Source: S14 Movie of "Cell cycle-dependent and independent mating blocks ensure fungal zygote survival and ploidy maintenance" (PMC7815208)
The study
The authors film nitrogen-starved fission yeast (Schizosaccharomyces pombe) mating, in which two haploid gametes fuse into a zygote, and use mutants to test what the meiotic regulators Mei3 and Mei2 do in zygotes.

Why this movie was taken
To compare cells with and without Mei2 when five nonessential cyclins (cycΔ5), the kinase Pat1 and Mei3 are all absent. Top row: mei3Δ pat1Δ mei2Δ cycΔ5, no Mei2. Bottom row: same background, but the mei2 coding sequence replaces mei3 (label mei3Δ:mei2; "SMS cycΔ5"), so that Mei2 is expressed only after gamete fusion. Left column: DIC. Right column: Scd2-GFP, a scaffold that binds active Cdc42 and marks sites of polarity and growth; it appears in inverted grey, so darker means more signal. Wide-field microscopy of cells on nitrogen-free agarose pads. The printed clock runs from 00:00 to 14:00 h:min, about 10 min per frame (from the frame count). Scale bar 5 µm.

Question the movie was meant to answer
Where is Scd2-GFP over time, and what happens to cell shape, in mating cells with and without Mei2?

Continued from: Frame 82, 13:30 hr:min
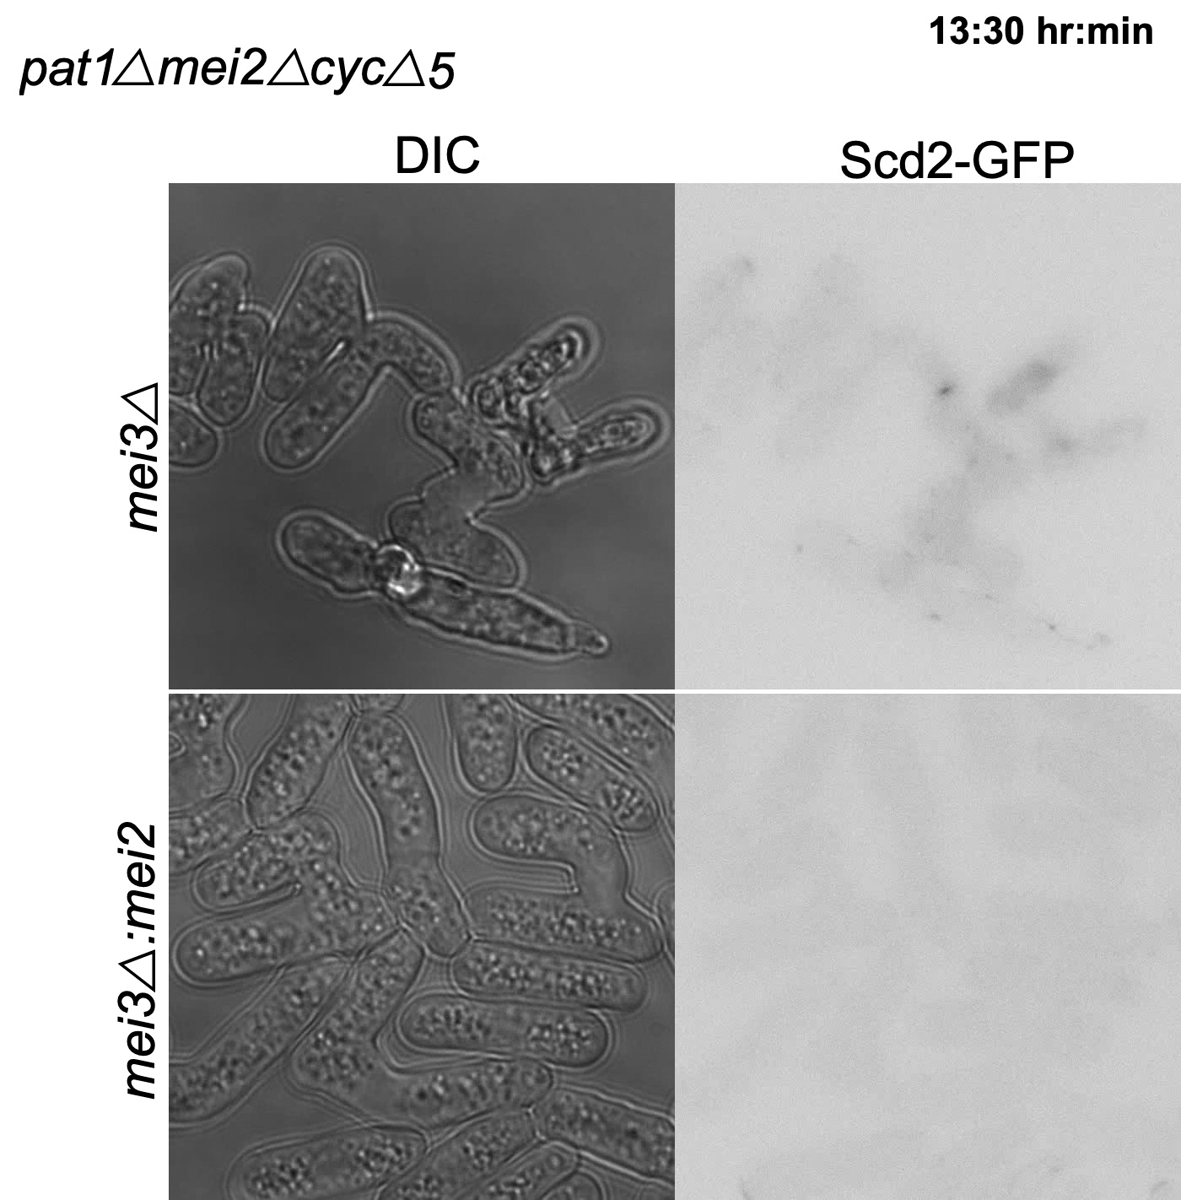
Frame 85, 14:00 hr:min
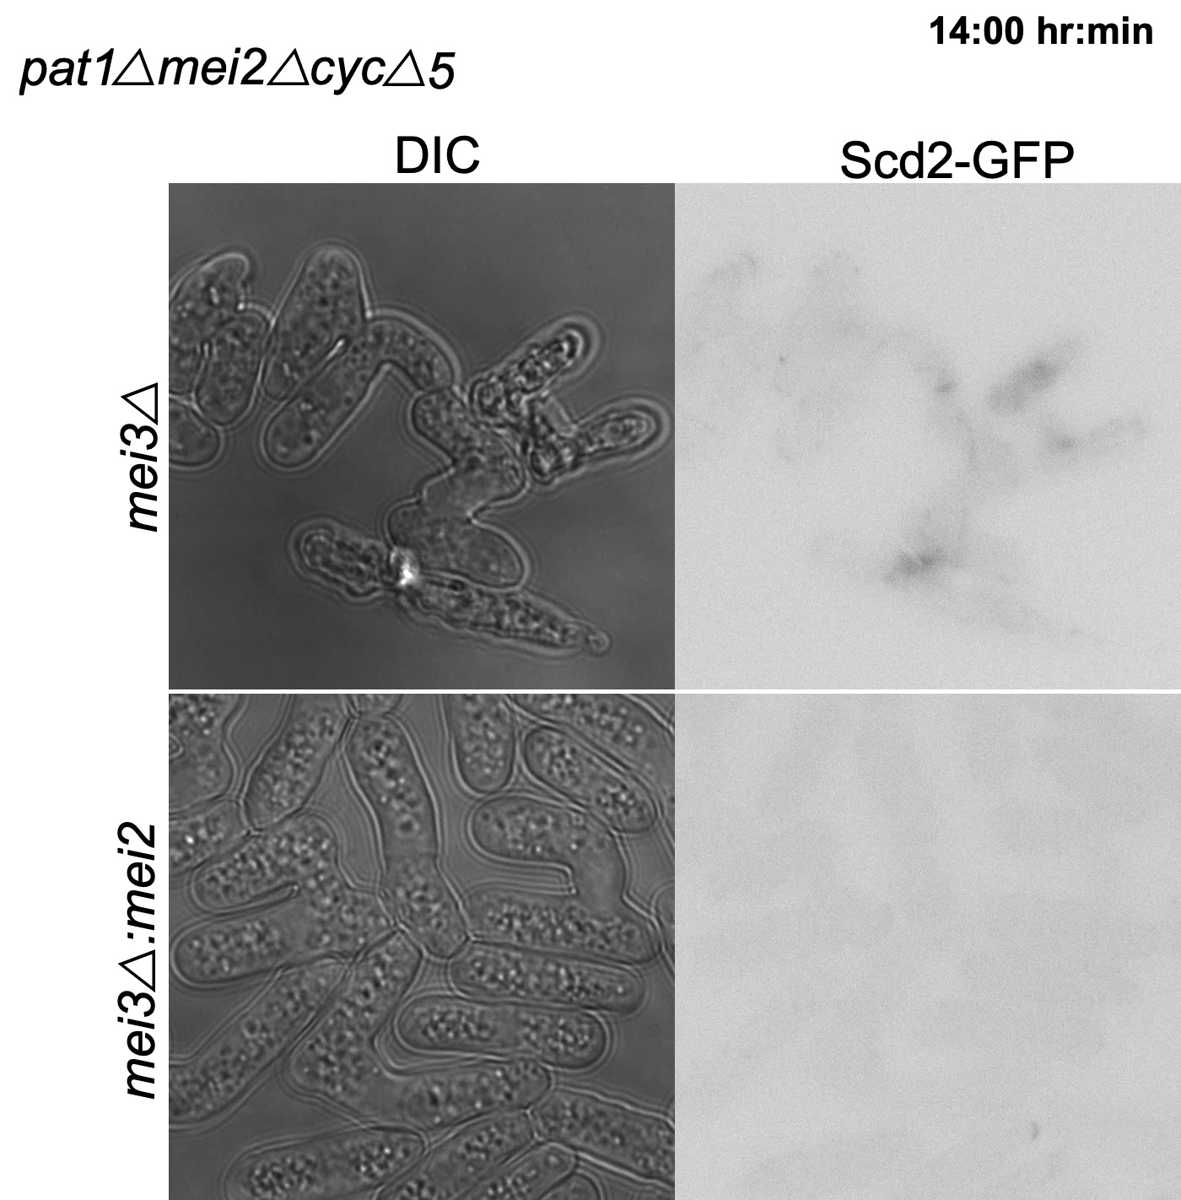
Without Mei2, the end-to-end pair now dies, completing the turgor loss suspected at 13:30. Both halves shrink and wrinkle together from about 13:40, clearly so by 13:50, which supports a shared cytoplasm and hence earlier fusion. A strong Scd2 focus appears at 13:50 where this pair's neck abuts the cytoplasm-sharing zygote, just beside the collapsing refractile knob, then becomes a diffuse smear by 14:00. It is probably a late polarity site in the surviving zygote, perhaps a renewed mating attempt, but signal from the dying neck is an alternative. The upper-left zygote still ends in its curved projection, with a patch at the tip until 13:50 that then weakens, and a boundary there argues against fusion. Death probably follows wall remodelling at misplaced growth or fusion sites, though the cause is not visible.

With Mei2, zygotes keep their shape and form no clear patch, while a small spot at 14:00 sits at a junction between other cells. Overall, the movie supports Mei2 blocking zygotic repolarization and growth without Mei3, Pat1 or the five cyclins. About five zygotes per strain can be followed, but only one mei2Δ fusion is proved by shared cytoplasm.

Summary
Starved gametes use active Cdc42, marked by Scd2, to find a partner and to focus wall removal where they touch. Zygotes must then stop this programme. In both strains, gametes shifted Scd2 from free ends to shared contacts by about 01:10, before *mei2* should be expressed. In the Mei2-replacement strain, about five pairs lost their foci and joined between 02:00 and 02:50. Their necks widened over the next hours, and they then kept their shape without clear new patches until 14:00. In the mei2Δ strain, contacts persisted longer, and about five pairs probably fused between 04:00 and 06:00. One fusion is firm: its unequal cytoplasmic signal was shared from 05:50. Scd2 returned beside that zygote's neck by 06:40 and later moved around the neck as it thickened. In the upper-left pair, Scd2 turned toward this neighbour from about 04:40, and from 07:30 a curved projection grew there with Scd2 at its tip. The right-hand neck grew outward under a persistent focus before both halves collapsed at 07:50. The end-to-end pair repolarized beside its neck and at its far tip, and collapsed from 13:40.

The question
Without Mei2, Scd2 stays at or returns to the zygote cortex after fusion and accompanies splaying, neck thickening and projections. With Mei2, it leaves the fusion site and zygotes stay quiet and stable in shape. The key frames are 02:30 and 04:10 for Mei2 zygotes, 04:30–09:50 for mei2Δ repolarization, and 14:00 for both shapes. The answer is clear for this field, and a second movie of the same strains shows the same contrast in shape and lysis. Most mei2Δ fusions are inferred from outlines and Scd2, not from mixing. Fading signal and shifting focal planes weaken late Scd2 comparisons, although unmated cells still polarized at 08:00 and the difference in shape does not depend on fluorescence. Mei2 can therefore probably act without Mei3, Pat1 or these cyclins.

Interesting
First, a probable mei2Δ zygote grows a curved projection toward another zygote, with Scd2 at their contact from about 05:00 to 13:50. This suggests renewed mating between zygotes that begins within half an hour of fusion. I am fairly confident of the attempt; a boundary at the tip argues against fusion by 14:00. Distinct cytosolic markers and nuclear labels in each pair would test it.

Second, two mei2Δ pairs shrink and wrinkle, while no Mei2 zygote visibly collapses. The right-hand pair loses a strong neck focus 10–20 min before it collapses. Misplaced wall digestion could explain this: Fus1 that fails to concentrate in a tight focus causes lysis during attempted fusion (PMC9671092). Death is fairly certain and its cause uncertain; a viability dye with a Fus1 marker, or removing Fus1 after the first fusion, would test whether the fusion machinery causes it.

Third, Mei2 zygotes' necks widen between 02:30 and about 06:00 without a distinct Scd2 patch. Turgor or residual wall digestion could enlarge the neck without a renewed polarity focus. I am fairly confident of the widening, less of the mechanism; faster confocal imaging of glucanases, wall synthases and Cdc42-GTP, with osmotic shifts, would separate these possibilities.

